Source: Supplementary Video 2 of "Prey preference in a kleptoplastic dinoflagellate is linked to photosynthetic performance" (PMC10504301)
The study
Durinskia capensis is a single-celled dinoflagellate that takes up diatoms and keeps their organelles, including the plastids, for a limited time (kleptoplasty). The authors offer it different diatom species, record its behaviour and growth, and compare photosynthesis of the diatoms before and after uptake.

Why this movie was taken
It belongs to a feeding test with four diatom species. D. capensis (strain NY101) was cultured for three weeks without free-living diatoms, then diatoms were added as single cells or clumps. Here one cell of Nitzschia captiva (strain IRTA-CC-152), the diatom on which the dinoflagellate is kept in culture, was added; a red arrow marks it. The test was repeated 5 times. Unlabelled live cells are seen in one panel under a light microscope with a colour camera (Zeiss Axiocam 305 color). Single recordings could last at most 15 min. No clock or scale bar is visible in the first and last frames; frame interval and playback speed are not stated.

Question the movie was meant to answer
How do the dinoflagellates behave towards the added diatom cell, and if they respond, when?

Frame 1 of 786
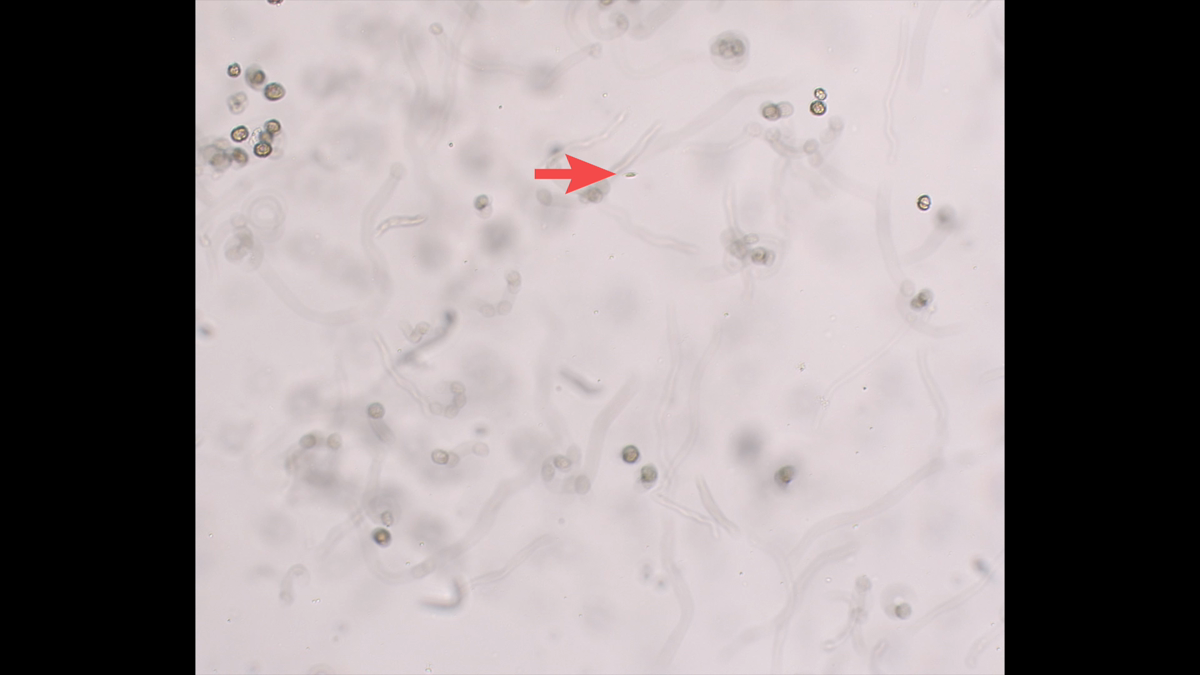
The system is a predator and a prey it both eats and exploits. *Durinskia capensis* is a swimming dinoflagellate that feeds on diatoms. In earlier work it attached by its ventral side, sucked out the diatom's organelles through a feeding tube, the peduncle, and left the silica frustule behind (PMC6642167). The stolen plastids do not last, so the cell must keep finding prey, presumably by swimming, contact and probably chemical cues from the diatom. Here the dinoflagellates have spent three weeks without free diatoms, so their plastids are probably ageing, and a single *Nitzschia captiva* cell, their usual prey, tests whether they notice it and how soon.

At the start, some cells look still and others active. Sharply outlined, rounded cells with dense, pigmented contents, several gathered in a loose group far from the diatom, may be resting, although one view cannot show that; their pigment is most likely in diatom-derived plastids. Many others seem to be swimming: the pale winding tracks and strings of ghost-like discs are probably moving cells smeared or blended over time, rather than filaments or empty cells.

The diatom, about three-quarters as long as a dinoflagellate is wide and far narrower, lies free at the arrow tip. A faint cell and tracks lie nearby, but no cell is clearly attached and no crowd surrounds it. One frame cannot separate chance passage from attraction, so this is the baseline.

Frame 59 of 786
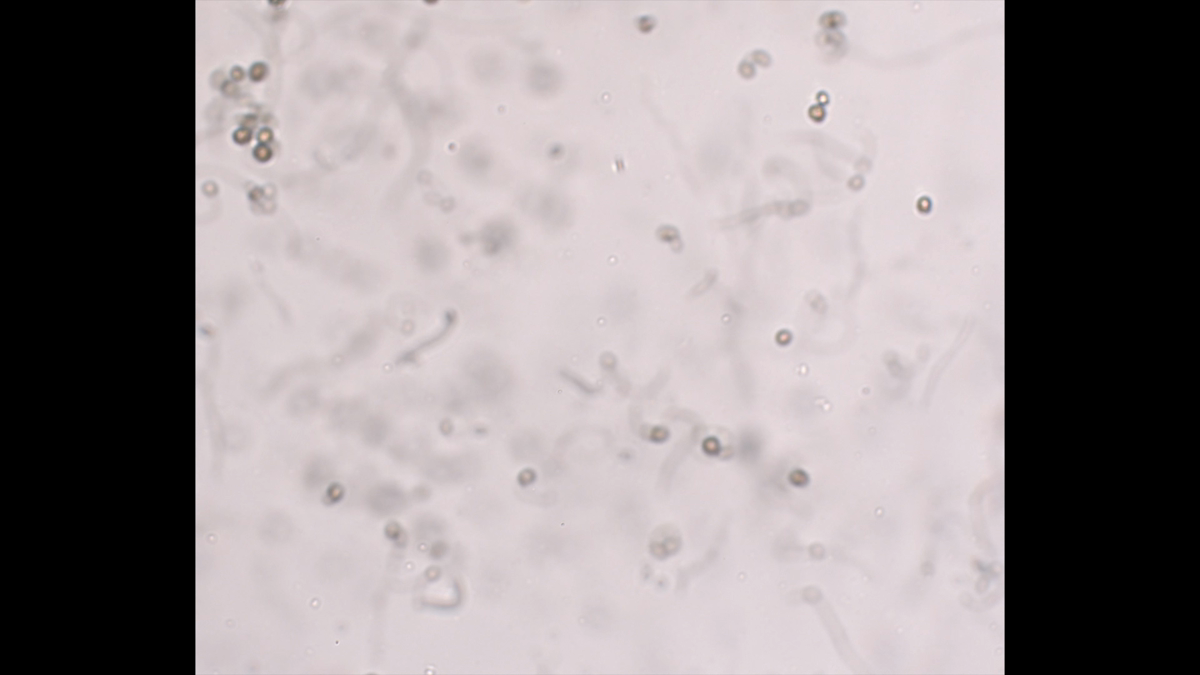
The *Nitzschia* is already on the move, probably gliding, while the dinoflagellates swim independently and show no visible response to it. It slides by nearly a dinoflagellate's width along its own long axis, swings through about a right angle, travels another width along the new axis, then backs up by about half a width. Small debris specks beside it hold their places, so neither flow nor a single nudge explains this well. Raphid diatoms such as *Nitzschia* glide on secreted mucilage and commonly reverse. The turn comes soon after a swimmer passes about a body width away, so its wake could have helped with that step alone.

The pale winding tracks and chains of discs take new positions in every view, confirming that they are swimmers. Some pass near the diatom, but no cell is seen to stay with it and no crowd forms. If chemical cues are leaking from this single cell, they have not yet visibly redirected its neighbours.

Sharp outlines do not always mark resting cells, since several dark cells have moved away. A few in the distant group and near the opposite edge do stay put, while swimmers come and go around that group, so it is probably a preferred stopping place unrelated to the new prey. The final softening is a focus change.

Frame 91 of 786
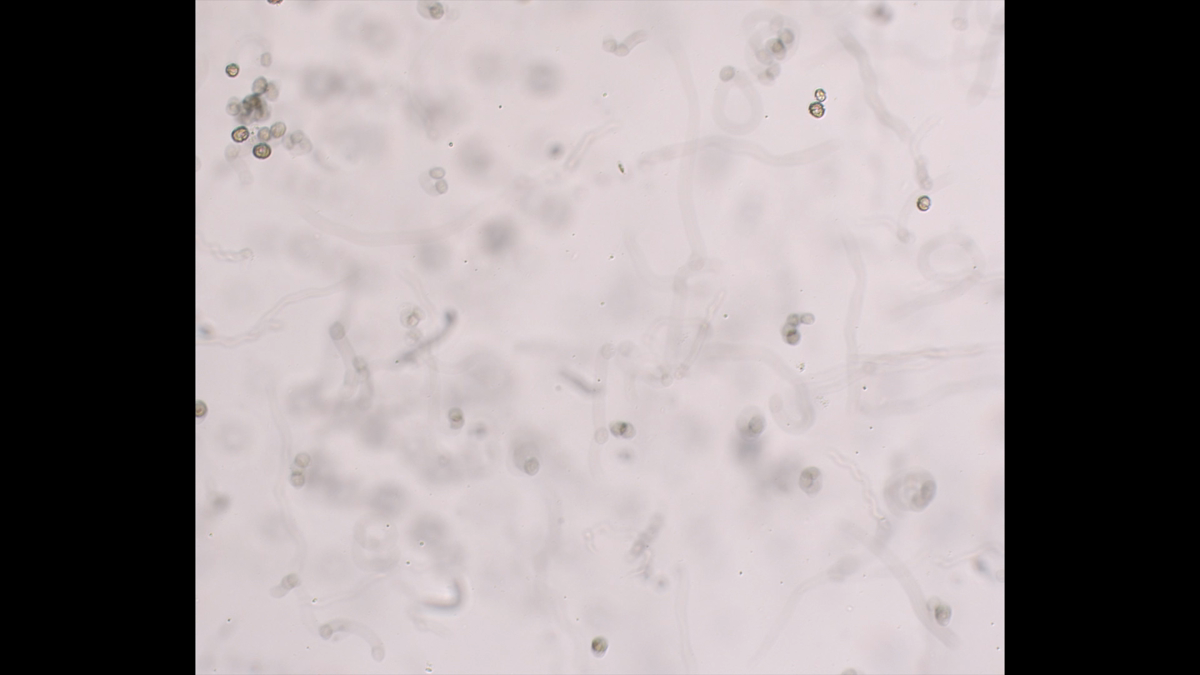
The *Nitzschia* keeps shuttling, while the dinoflagellates search or cruise independently and none visibly responds. The diatom glides out by about two-thirds of a dinoflagellate's width, then comes back most of the way, tilting and partly tilting back, so it ends almost where it began. Such out-and-back movement beside unmoving debris specks fits raphe-driven gliding with a reversal. It now shows as a compact pigmented cell, clearer because of refocusing. One swimmer comes within about a body width early on, but none stays, so passage nearby is not yet capture or even inspection. A weak or absent chemical gradient around one small cell could explain this.

The swimming paths say more about the predator. Some are long and gently curved, others close into loops, and a few have a wavy, braided edge. In other dinoflagellates the transverse and longitudinal flagella together drive a rotating, helical path, which probably produces these waves. The loops occur well away from the diatom, so turning alone is not evidence of attraction.

The distant group still exchanges some members while others hold position, which fits a stopping place unrelated to the new prey.

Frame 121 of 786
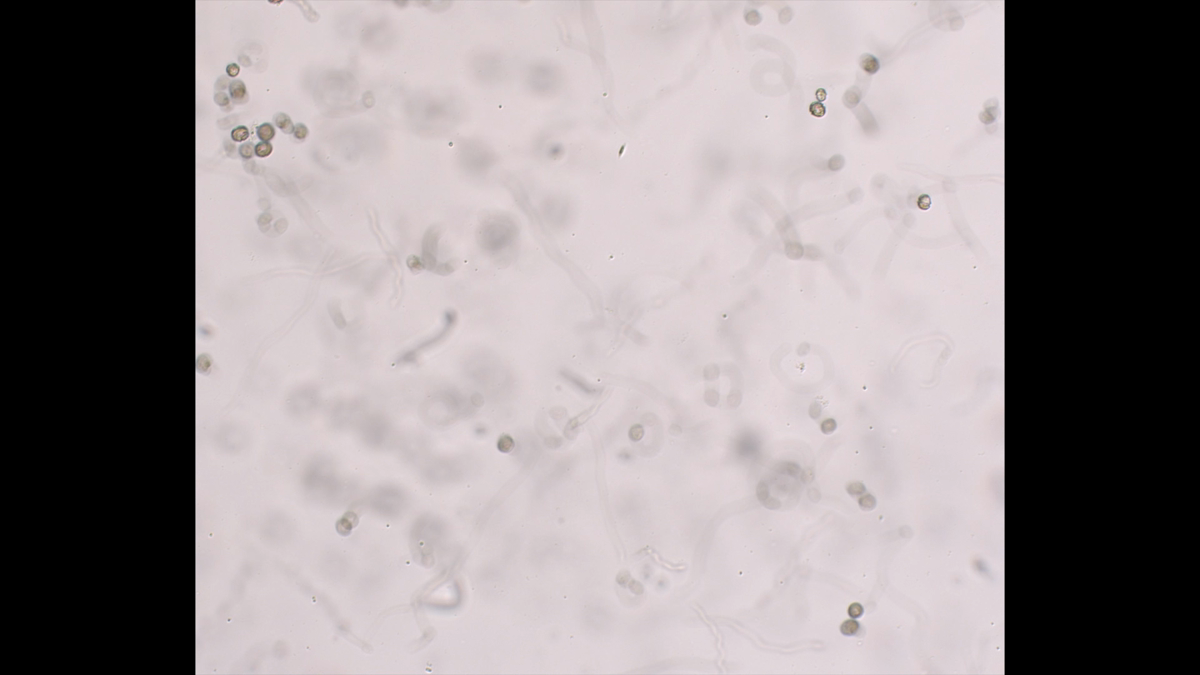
The diatom is gliding steadily under its own power, while the dinoflagellates still show no response to it. The *Nitzschia* advances in small, even steps in one direction, roughly along its long axis, by a little more than a dinoflagellate's width, while fine debris specks beside it hold position. A swimmer's nudge or wake should give an abrupt, irregular shift, so this favours raphe-driven gliding, known in other pennate diatoms to combine secreted mucilage with an actin-myosin system. The prey is evidently alive and active, not an inert particle.

A swimming track now ends close ahead of the diatom, but no dinoflagellate is seen in contact or staying beside it. Swimmers circle repeatedly at a spot far from the diatom, so tight turning remains part of their ordinary behaviour. The distant group loosens as some members shift or leave and others stay, with no recruitment toward the prey.

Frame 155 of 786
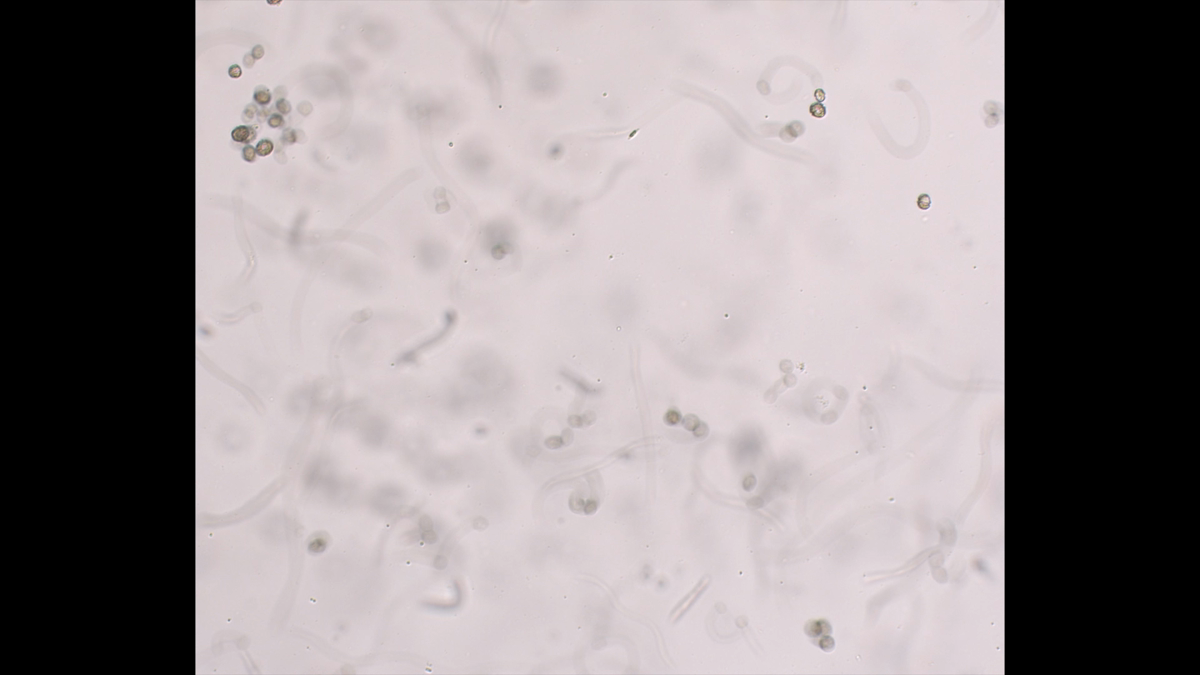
The dinoflagellates still ignore the *Nitzschia*, yet they seem able to gather around something else. The distant group tightens from a loose scatter into a compact ring of about a dozen cells, with members joining and leaving while a few hold still. Tiny granules lie at its centre, and other swimmers loop around similar granular specks on the far side of the diatom. This weakens my earlier reading of a mere stopping place: the granules may be cell remains leaking dissolved attractants, with swimmers turning back whenever the signal drops. Adhesion or a shared surface could also hold them, and the granules' identity is unknown.

The diatom advances about one more dinoflagellate width, with its largest step midway, then nearly stops as it tilts. That still fits gliding, although the uneven pace leaves room for a nudge. One swimming track now runs right up to the diatom, the closest approach so far, but no predator is seen attached or lingering, so contact remains unproven.

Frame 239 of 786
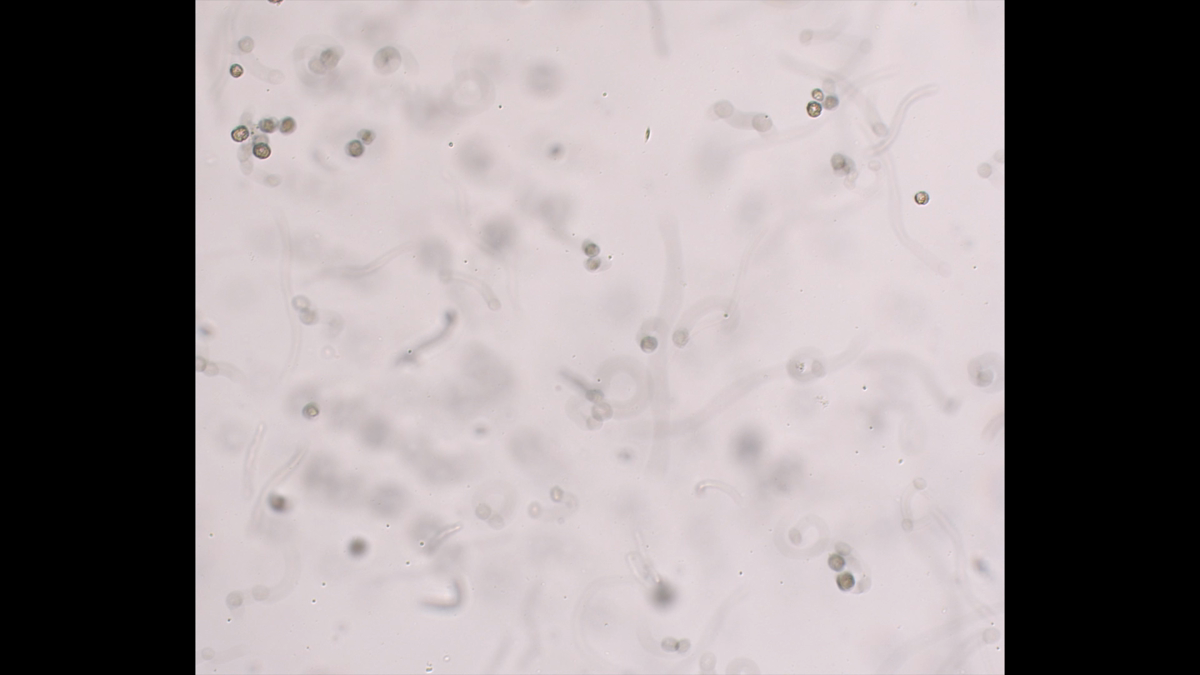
A swimming dinoflagellate touches the *Nitzschia* for the first time, but does not keep hold of it. Early on, the swimmer's discs lie against the diatom while the diatom itself appears twice at different tilts, and by the next view it has turned through roughly a right angle and jumped half a dinoflagellate width. That abrupt turn fits a collision. The swimmer is then gone, so contact alone is evidently not enough for capture.

The diatom soon travels on in small steps along its new axis, swings round, stops and backs away in a wide arc, ending about one dinoflagellate width from where it began while debris specks beside it stay in place. Raphid diatoms commonly reverse by switching the direction of raphe traction, so these steady runs still look like gliding, with the one sharp turn imposed from outside.

The distant ring repeatedly thins and refills around two or three cells that hold still, so most members are brief visitors. Swimmers also circle the same granular speck on the diatom's far side at several separate moments. That supports a local attractant leaking from debris, but only weakly: a neighbouring granular patch is no longer circled, and similar loops form where no granules are visible.

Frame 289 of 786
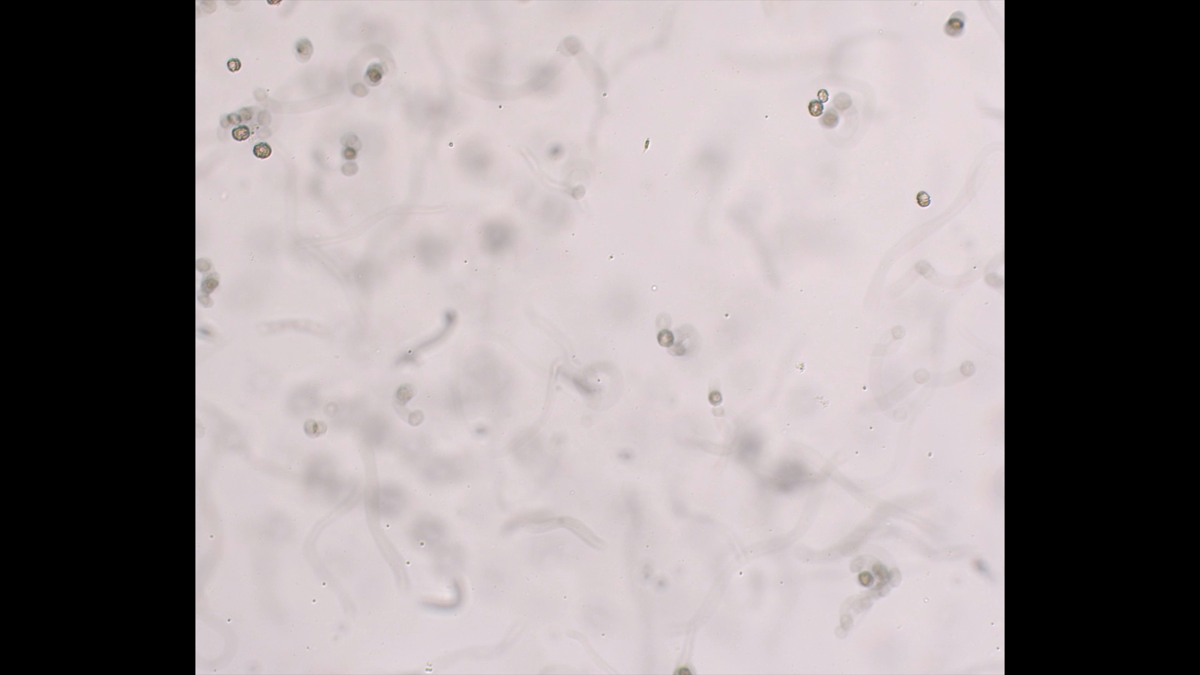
The dinoflagellates still do not respond to the *Nitzschia*, but some keep lingering in places far from it. Near the opposite edge from the distant ring, a pair loosens into a chain, swirls, briefly closes into a tight rosette, then loosens again. Another spot, many body widths from the diatom, stays occupied throughout by cells that circle or pause. Neither place has an obvious granular centre, so brief adhesion, pairing of cells or swimming in tight circles are as plausible as an attractant. The speck circled earlier draws no loops after the opening part of this interval, which weakens the debris-attractant idea.

One correction: because motion is blended over time, one circling cell can appear as several discs, so my count of about a dozen in the ring may be too high.

The diatom backs away by about half a dinoflagellate width, then almost stops, consistent with slowing glide. One swimmer appears about two body widths from it and soon leaves without contact, so proximity alone still does not trigger capture.

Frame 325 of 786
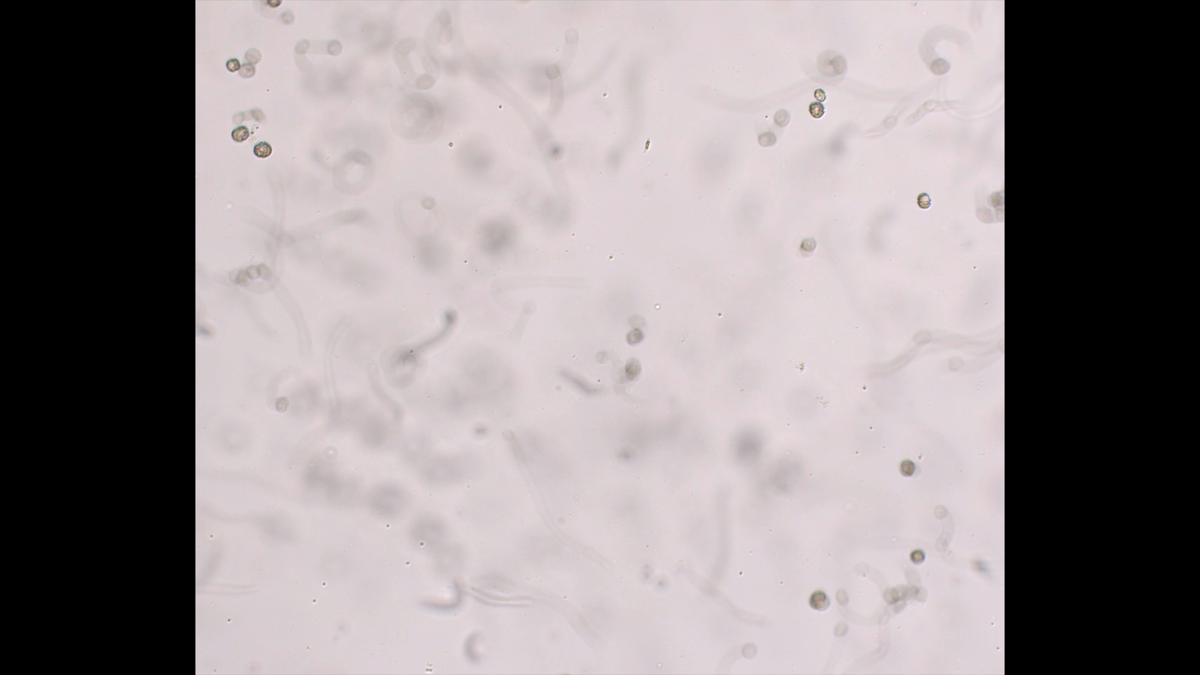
The diatom has stopped gliding and the dinoflagellates still show no lasting response to it. The *Nitzschia* keeps its place and tilt throughout. Pauses are common in raphe-driven gliding, so this fits the slowing seen before and does not suggest the cell is dying. One out-of-focus path runs right beside it, perhaps at another depth. Late in the interval a swimmer comes within about one body width, bends sharply at its nearest point and leaves, and the diatom does not stir. The turn could be a reaction to a cue from the prey, but swimmers bend as sharply where there is no prey.

The predators' contacts are mostly with each other, and brief. A swimmer settles against the resting pair on one side of the diatom, remains through the later part of the interval, then is gone. The former rosette stretches into a chain, bunches again, then breaks up, leaving separate cells nearby. The distant ring shrinks to its long-term residents and a few visitors. Such easy coming and going argues against firm adhesion. Repeated encounters, weak local cues or mating-related contact remain possible, but no fusion or feeding is visible.

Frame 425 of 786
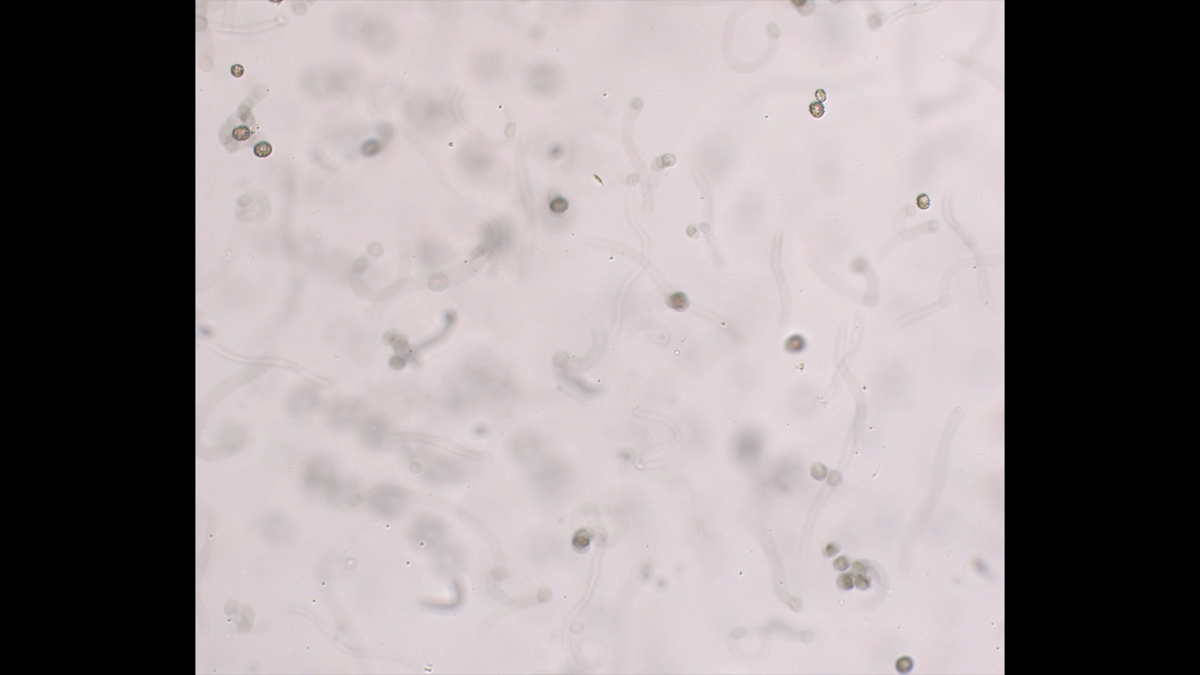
The *Nitzschia* resumes gliding, and dinoflagellates now brush it repeatedly without holding on. After a short pause it travels roughly four dinoflagellate widths in small, fairly even steps, swinging round as it goes, while debris specks nearby hold their places, so this longer run further supports raphe-driven traction. The earlier stop was therefore a pause, not a loss of vigour. Swimming tracks reach one end of the diatom early in the run and again late in it. Near the close, just after one more track ends there, the diatom appears at two tilts at once and then points the other way, a sudden turn that fits a bump. These may be chance collisions or probing of the prey.

For the first time, a pigmented dinoflagellate stays near the diatom at several successive moments, about two to four body widths away. The gap narrows mainly because the diatom glides toward it. This could be early sensing, an ordinary pause, or different cells passing through.

Predators also regroup far from the prey: near the broken-up rosette, cells come together again and end as a tight cluster of about five. Recurrence suggests mutual attraction or a local cue, but motion blending makes the count uncertain and no feeding or fusion is visible.

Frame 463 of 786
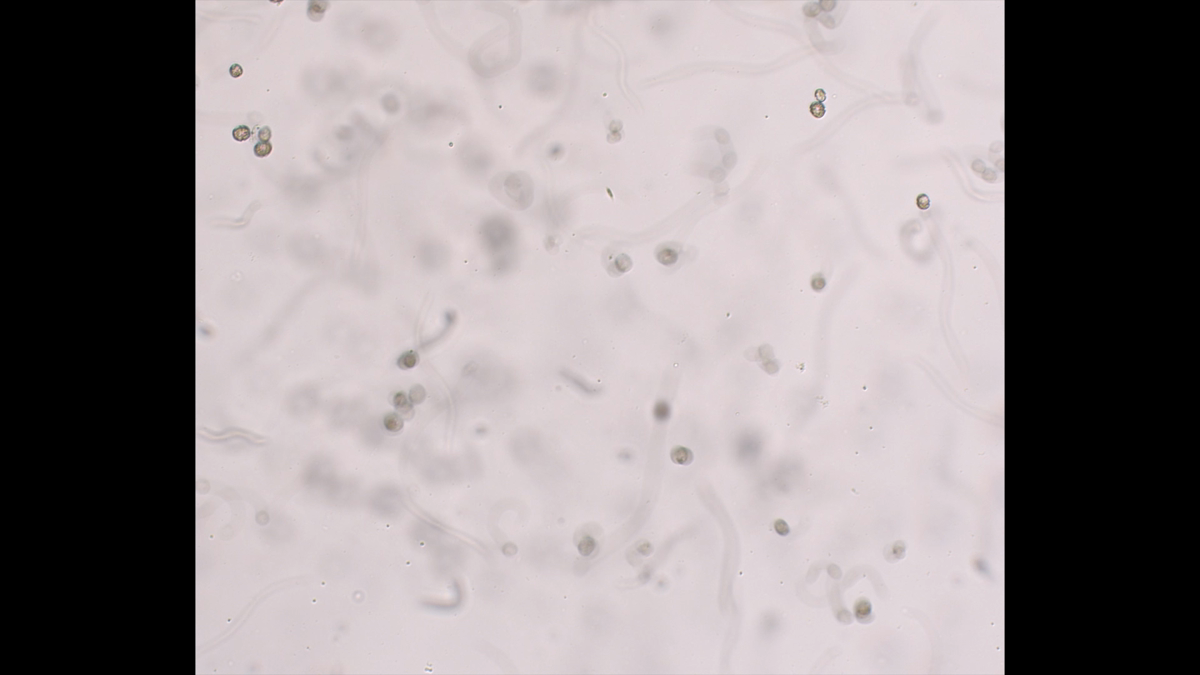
Dinoflagellates now gather loosely around the *Nitzschia*, probably the first sign that they sense it, though none settles on it. Pigmented cells circle, bunch and pause on two sides of the diatom for most of the interval. About three times as much of the area within four body widths is covered by cells as at typical places elsewhere in the field, where earlier the diatom's surroundings were no busier than average. At the closest, swimmers loop within about one body width, and one faint track overlaps it. A cue leaking from the diatom, perhaps after the earlier bumps, would make passing cells turn back in this way. Coincidence is still possible, because similar loitering goes on far away.

The diatom keeps shuttling under its own power. It first creeps back by about half a dinoflagellate width, then reverses and advances until it is roughly one width beyond where it began, swinging to a steeper tilt. Debris specks beside it do not move, so alternating raphe traction still explains this better than a push.

The distant cluster of about five disperses, leaving one or two cells circling there. Such easy release argues against firm adhesion or shared feeding, although a transient cue or brief cell–cell contact remains possible.

